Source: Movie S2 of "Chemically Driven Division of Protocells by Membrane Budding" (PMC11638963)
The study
The authors make cell-free vesicles from C10 (2-decen-1-yl-succinic acid), a simple amphiphile, and add a chemical fuel, the carbodiimide EDC. EDC converts C10 into an oily anhydride, which water hydrolyses back to C10. They test how different amounts of fuel affect the vesicles.

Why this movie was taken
It belongs to the experiments with a higher fuel dose. The sample is 65 mM C10 multilamellar vesicles in 200 mM MES buffer, pH 4.94, after addition of 23 mM EDC. There are no living cells. It is a single-panel confocal time-lapse in false colour (dark blue low, white high). The dye is not named in the caption; it is probably Nile Red (2 µM, as in the matching figure), which stains membranes and oil and is brighter in oily phases than in bilayers. The printed clock runs from 0.60 to 45.06 min; zero is probably fuel addition, but this is not stated. Scale bar 50 µm.

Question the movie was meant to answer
Does the appearance of the C10 structures change over time after the fuel is added, and if so, how and when?

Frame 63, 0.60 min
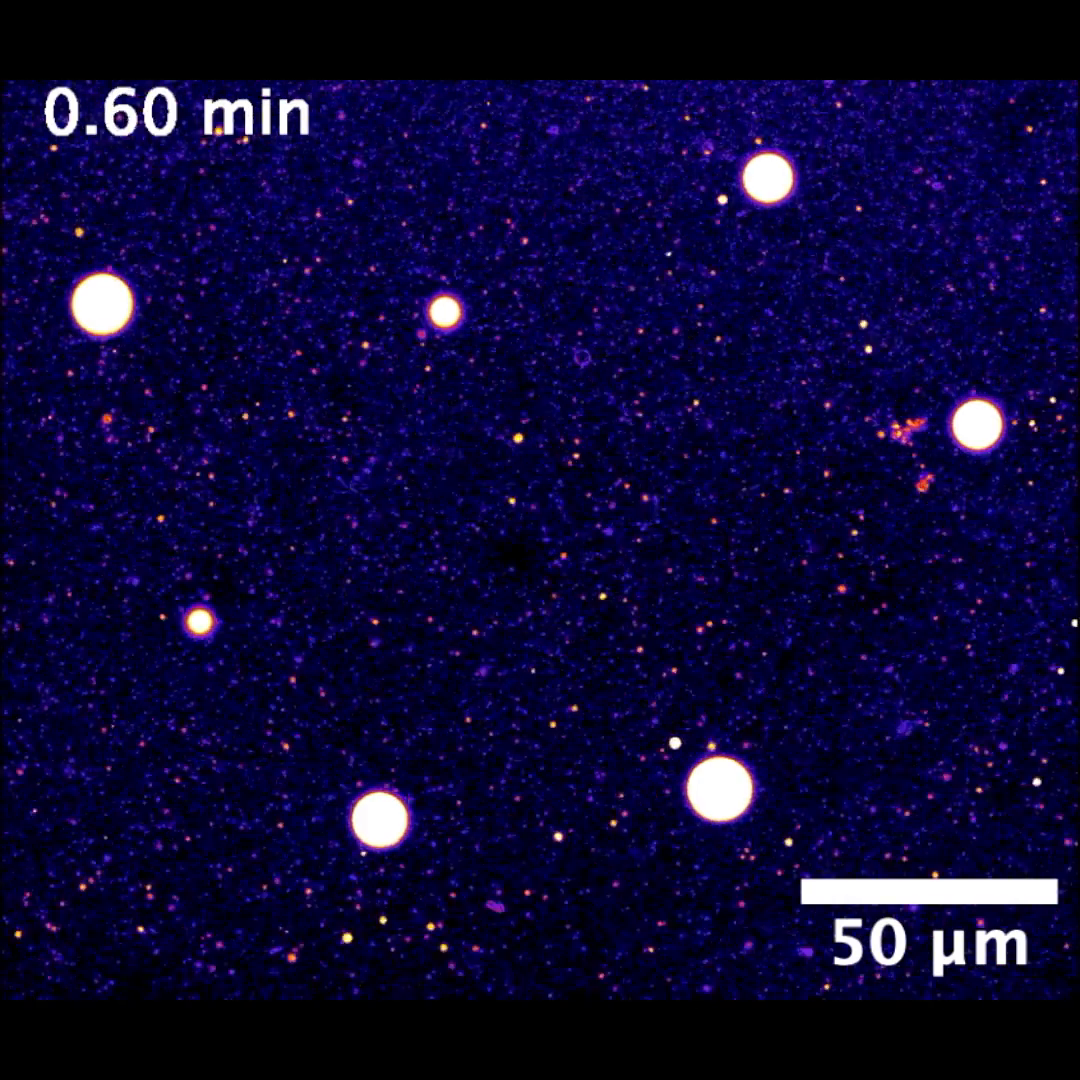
C10 is a single-chain amphiphile with a two-acid head. At pH 4.94 its heads are probably part charged and part protonated, so neighbours can hydrogen-bond and pack into bilayers, stacked here as multilamellar vesicles. EDC condenses the two acids of a head into a cyclic anhydride, which has no charge and behaves as oil; water then reopens it to C10. The anhydride therefore lasts only while activation keeps pace with hydrolysis. The experiment probes whether 23 mM EDC, enough in principle to convert about a third of the C10, lets the bilayers absorb the oil or forces it into a separate phase, and what happens as fuel runs out.

At 0.60 min the amphiphile is already spread over very different structures. Seven smooth, solidly bright spheres, about 5–13 µm across, sit among many submicron to micron-sized particles, a few irregular clusters and a faint thin-walled ring that looks like a hollow vesicle. The spheres' roundness and strong dye uptake suggest anhydride-rich droplets, with tension rounding a fluid interface. However, their signal is saturated, so densely stacked vesicles that predate the fuel would look much the same. Without a pre-fuel frame, their later behaviour must decide: oil should shrink or change as anhydride hydrolyses.

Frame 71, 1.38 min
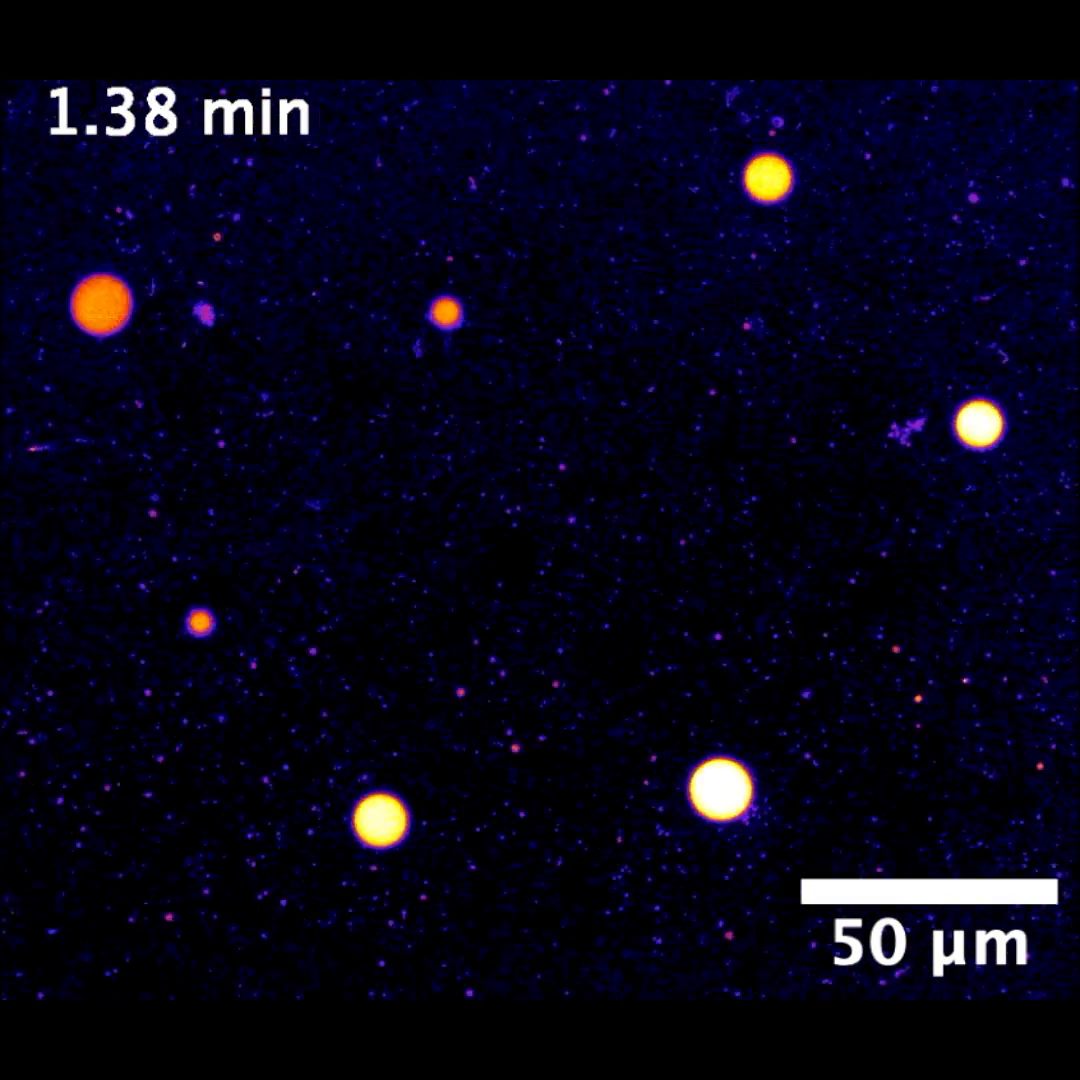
The large spheres lose dye signal but not material: all seven stay put, smooth and evenly filled, and any narrowing is no more than loss of their saturated glow would give. This argues against net dissolution of the droplets by hydrolysis, which should shrink them and is unlikely this early, with EDC probably still plentiful.

The dimming becomes visible by 1.16 min and follows location rather than size. The largest sphere on one side and the two small ones nearest it fade first, while spheres on the opposite side stay brightest, although saturation hides when each decline began. A surface-limited reaction should instead favour small spheres. Irregular clusters and free particles fade too, and fewer bright particles remain in the plane.

Such a shared loss could be dye redistributing into oil or membrane outside the plane, a changing chemical environment spreading across the sample, or simply bleaching. The spheres' identity as oil therefore remains unproven.

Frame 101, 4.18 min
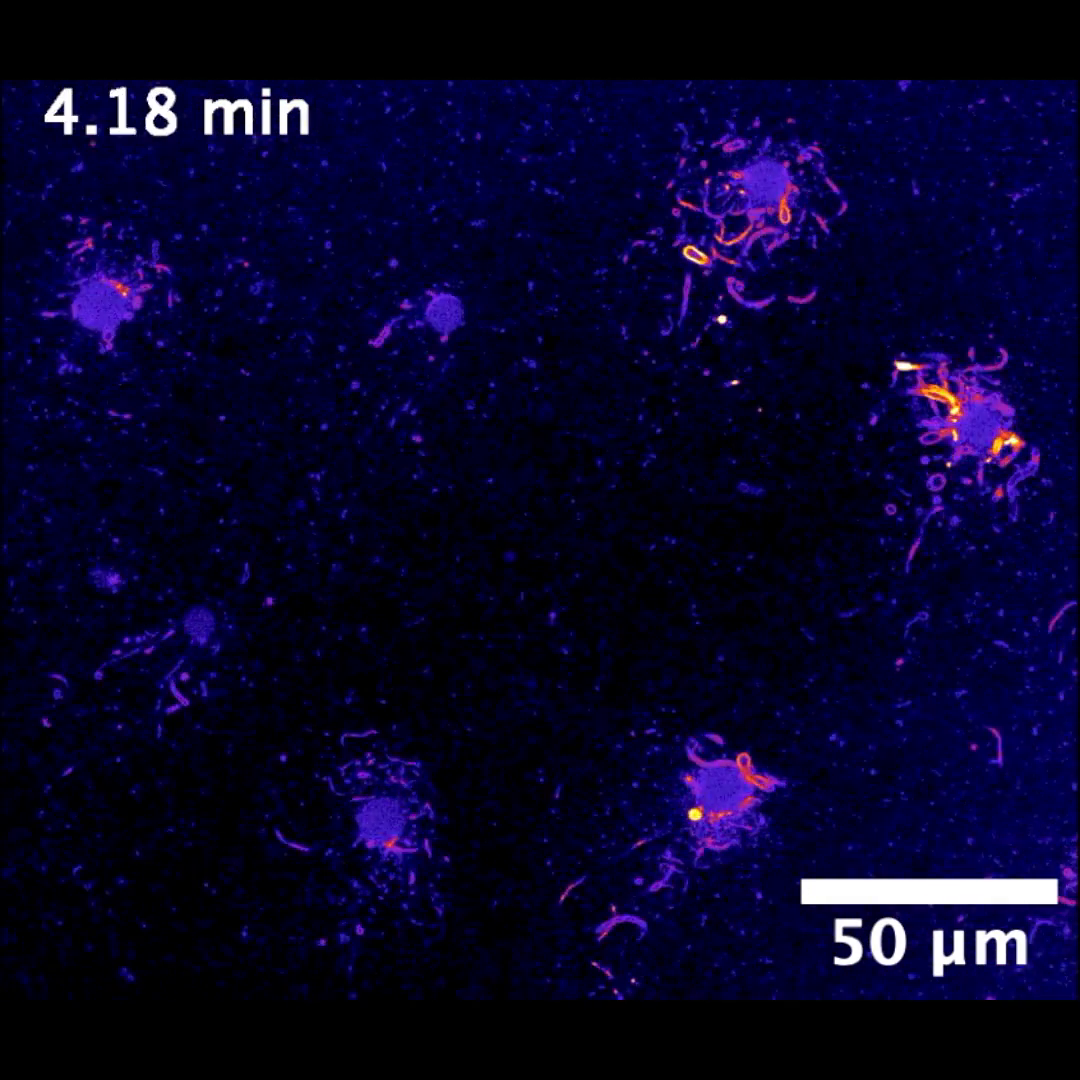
Membrane is now forming around the spheres. The probable source is anhydride hydrolysing at an oil–water interface: the regenerated C10 takes up water and stacks into lamellae that extrude as tubes, like myelin figures on other hydrating amphiphiles. A few short tubules lie near some spheres by 1.94 min, tubes border all seven by 2.62 min, and dense coronas surround several from 3.18 min. Paired bright edges around dark interiors mark many as hollow, and rings and short tubes lie free nearby.

The spheres dim further and their outlines roughen, but the large ones show no clear shrinkage, so most of their material remains. This favours oil, though swelling multilamellar vesicles could also extrude tubes. Some tubes now outshine their spheres, perhaps because dye enters new membrane.

The small spheres narrow until 2.28 min, then widen abruptly, suggesting a focal shift; this may exaggerate the tubes' sudden onset and weakens my earlier reading of location-dependent dimming.

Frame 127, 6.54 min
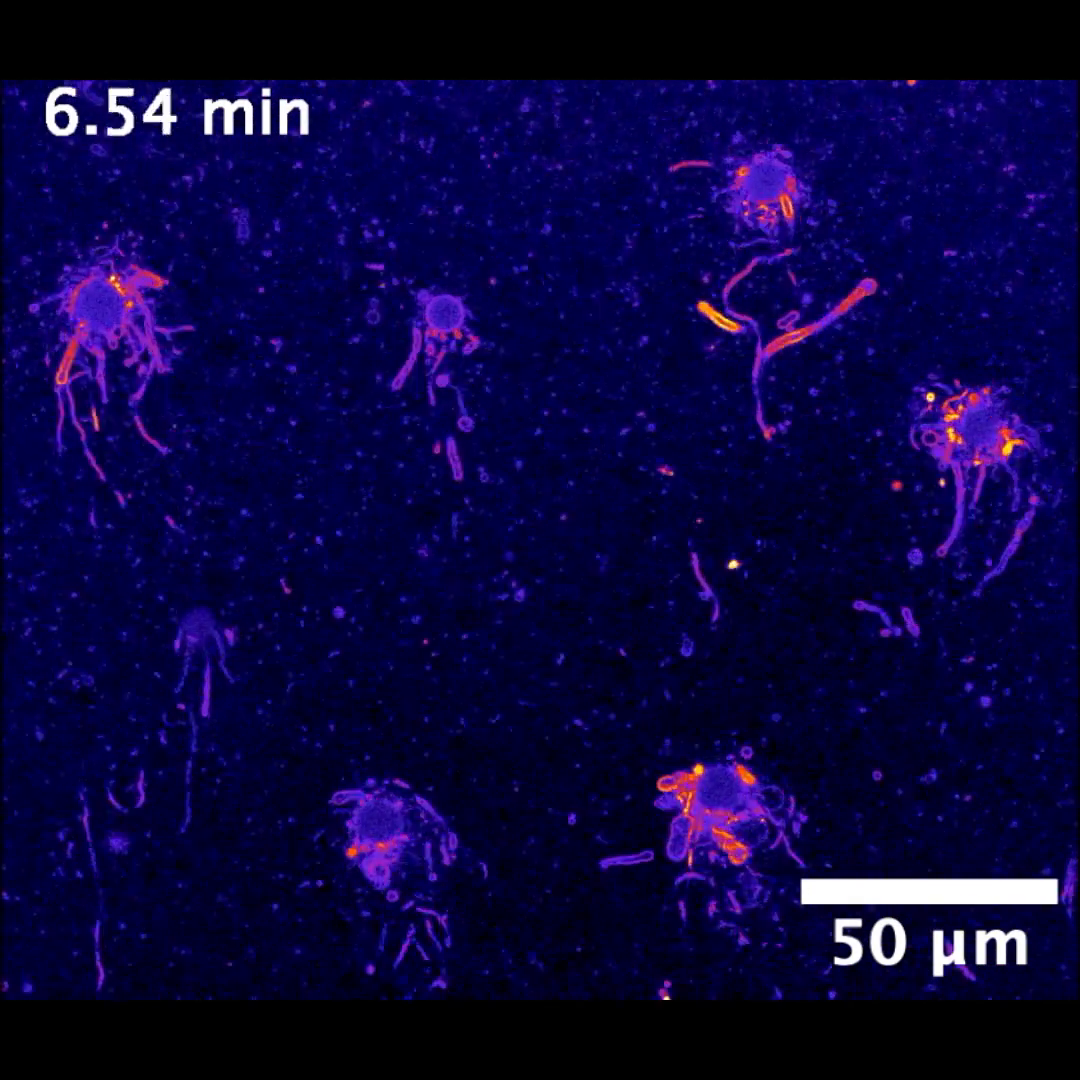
The growing membrane is now pulled into long, trailing tubes. At 4.18 min most coronas are tangles of short pieces, but by 6.54 min tubes from several spheres stream the same way, some over 20 µm long. A shared direction suggests weak flow combing tethered, fluid membrane, since growth alone should radiate evenly; the spheres stay put, probably stuck to the glass. Flow may also carry fragments off: the upper sphere's wide corona clears while free tubes and rings appear elsewhere.

Stretching is not the whole story. Near that sphere, two bright, double-walled tubes lengthen and join in a V, and a hollow bulge swells beside the lower right sphere from about 5.30 min. This fits continued supply of amphiphile and water, though fusion or entry into focus could contribute.

The spheres keep their size. Thin-walled hollow tubes need only a tiny fraction of a sphere's volume, so steady size cannot exclude slow hydrolysis of oil. A brighter rim on the small upper sphere suggests membrane coating a different core.

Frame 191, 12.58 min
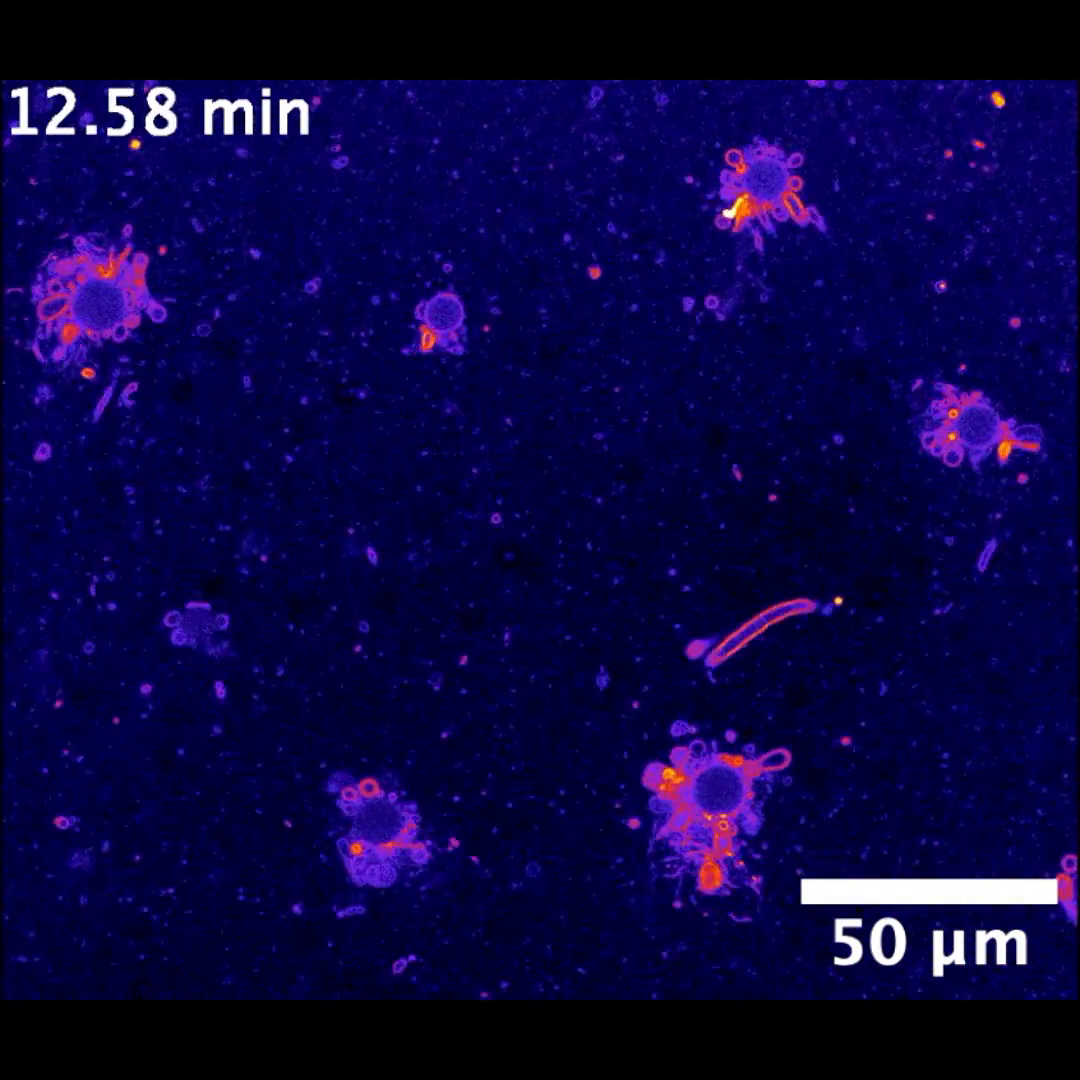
The membrane around the spheres is changing from long, thin tubes to short, wide lobes and rounded vesicles. The trailing tubes disappear in stages: most are gone by 10.46 min, while one on the lower right sphere lasts until 11.58 min. Some probably broke off and drifted away; others may have recoiled as the pull weakened. The rings that now fringe the coronas, petal-like around the faint small sphere, suggest tubes relaxing as water enters and rounding up, because a rounder vesicle encloses more water per membrane area. New vesicles budding from the spheres would look similar.

Free membrane also persists: a wide, double-walled tube about 20 µm long drifts near the lower right sphere. The earlier V comes apart by 8.66 min, so its arms probably touched or overlapped rather than fused.

The large spheres still do not clearly shrink, but several cores are now dimmer than their membrane coats. Bleaching of poorly replenished dye, or a core becoming less oily, could explain this, so oil remains unproven.

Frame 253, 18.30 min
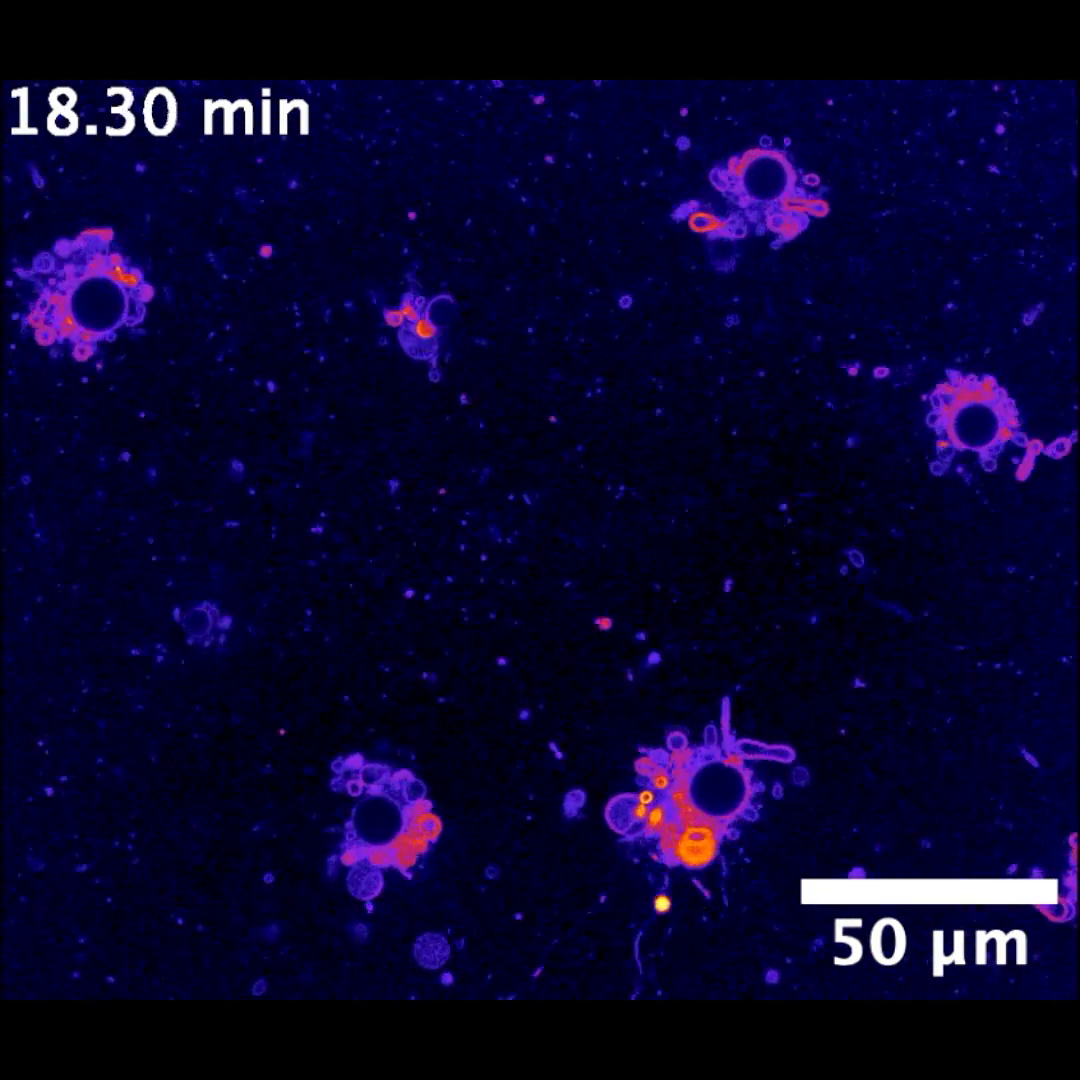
The large spheres' cores lose most of their dye signal, leaving dark interiors inside thin, sharp rims. The loss is gradual from about 14.5 min and continues to 18.30, but it is interrupted by one sudden drop of roughly a third at 16.28 min. The small spheres and the background drop by a similar fraction at that moment, so a focal or detection change makes the darkening look more abrupt and more synchronous than it was. The large cores keep their diameter. If Nile Red is the dye, the gradual part argues against a dye-rich oil core. A core could become a watery lumen if water replaces hydrolysing anhydride behind a membrane. Alternatively, oil could persist with its dye bleached or drawn into the coat.

The coats keep remodelling. A thick, double-walled tube emerges from the lower right sphere by 16.28 min, lengthens by 17.40 and is replaced by a compact ringed lobe at 18.30, supporting recoil and rounding, although tilting out of plane is possible. Tubes on different spheres point different ways, so shared flow alone no longer explains extension. Rounded bodies with speckled interiors beside the lower spheres may be vesicles enclosing smaller ones. A solid, intensely bright sphere about 3–4 µm wide also appears beside the lower right coat from about 14 min, so dye has not been bleached everywhere.

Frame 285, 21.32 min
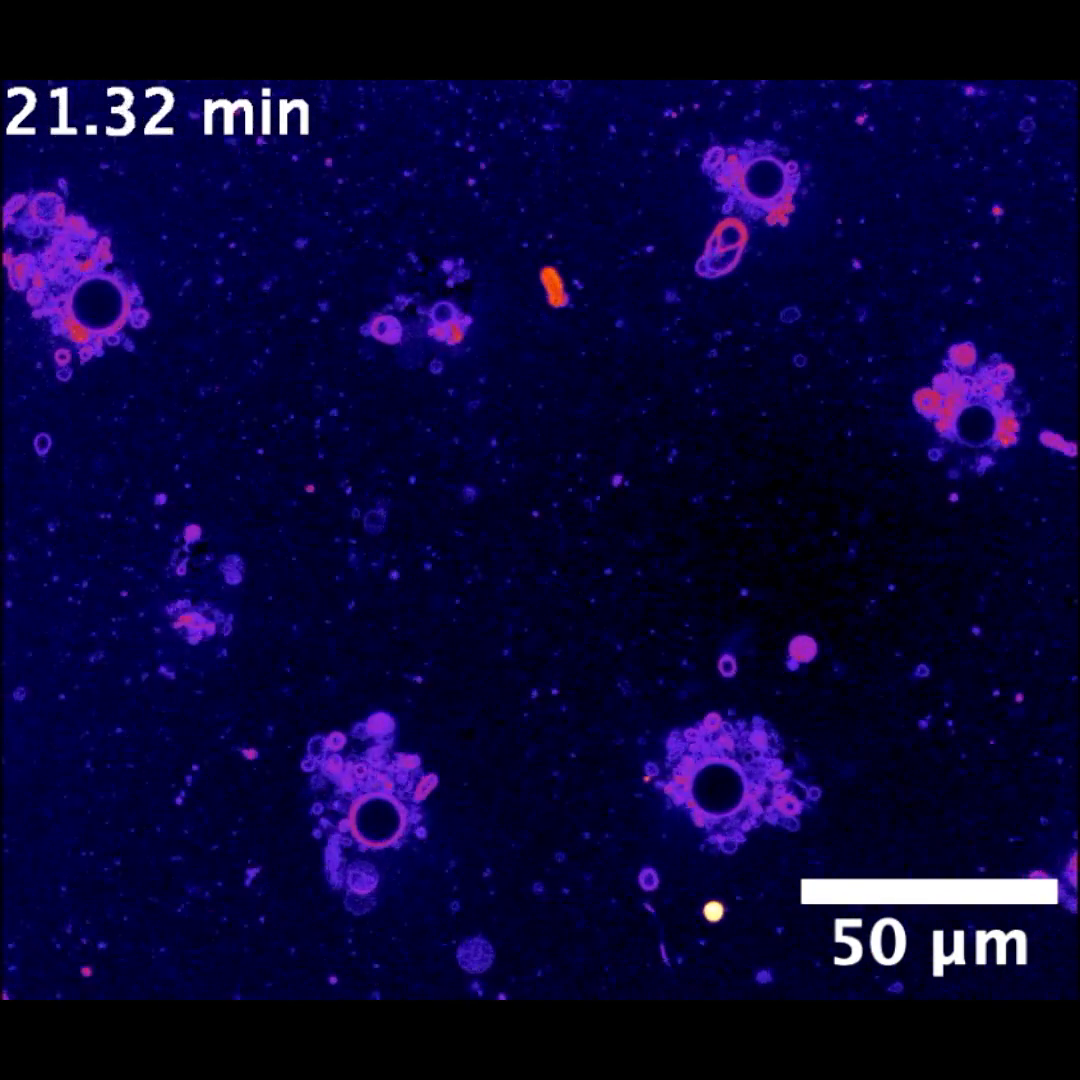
The reservoirs begin to empty, smallest first, while their coats break up into vesicles. The lower small core narrows from about 3.5 µm to 2 µm by 20.4 min and is closed by 21.32, and the upper small one shrinks from about 5 µm to under 3 µm. The large cores stay dark and narrow by only about 5–10%. This fits oily anhydride hydrolysing and returning C10 to membrane, because a small reservoir of the same oil should run out first, and it argues against stable watery lumens. A focal plane rising past the smaller spheres could look similar.

On the lower right sphere the two long tubes are gone by 19.42 min, leaving a compact crust of small rings. A free tube beside it at 18.74 is followed by a short oval, which fits detachment and rounding, though tilting or a different vesicle could look the same. Near the upper sphere, bright loops give way to nested rings that lengthen into an oval about 12 µm long, as expected of floppy vesicles with spare membrane. Several coats become lopsided in the same direction, which suggests weak flow shifting loosely held vesicles.

The intensely bright free sphere, nearly 4 µm wide, is back in view from 19.86 min. It could be residual oil or tightly stacked membrane that kept its dye.

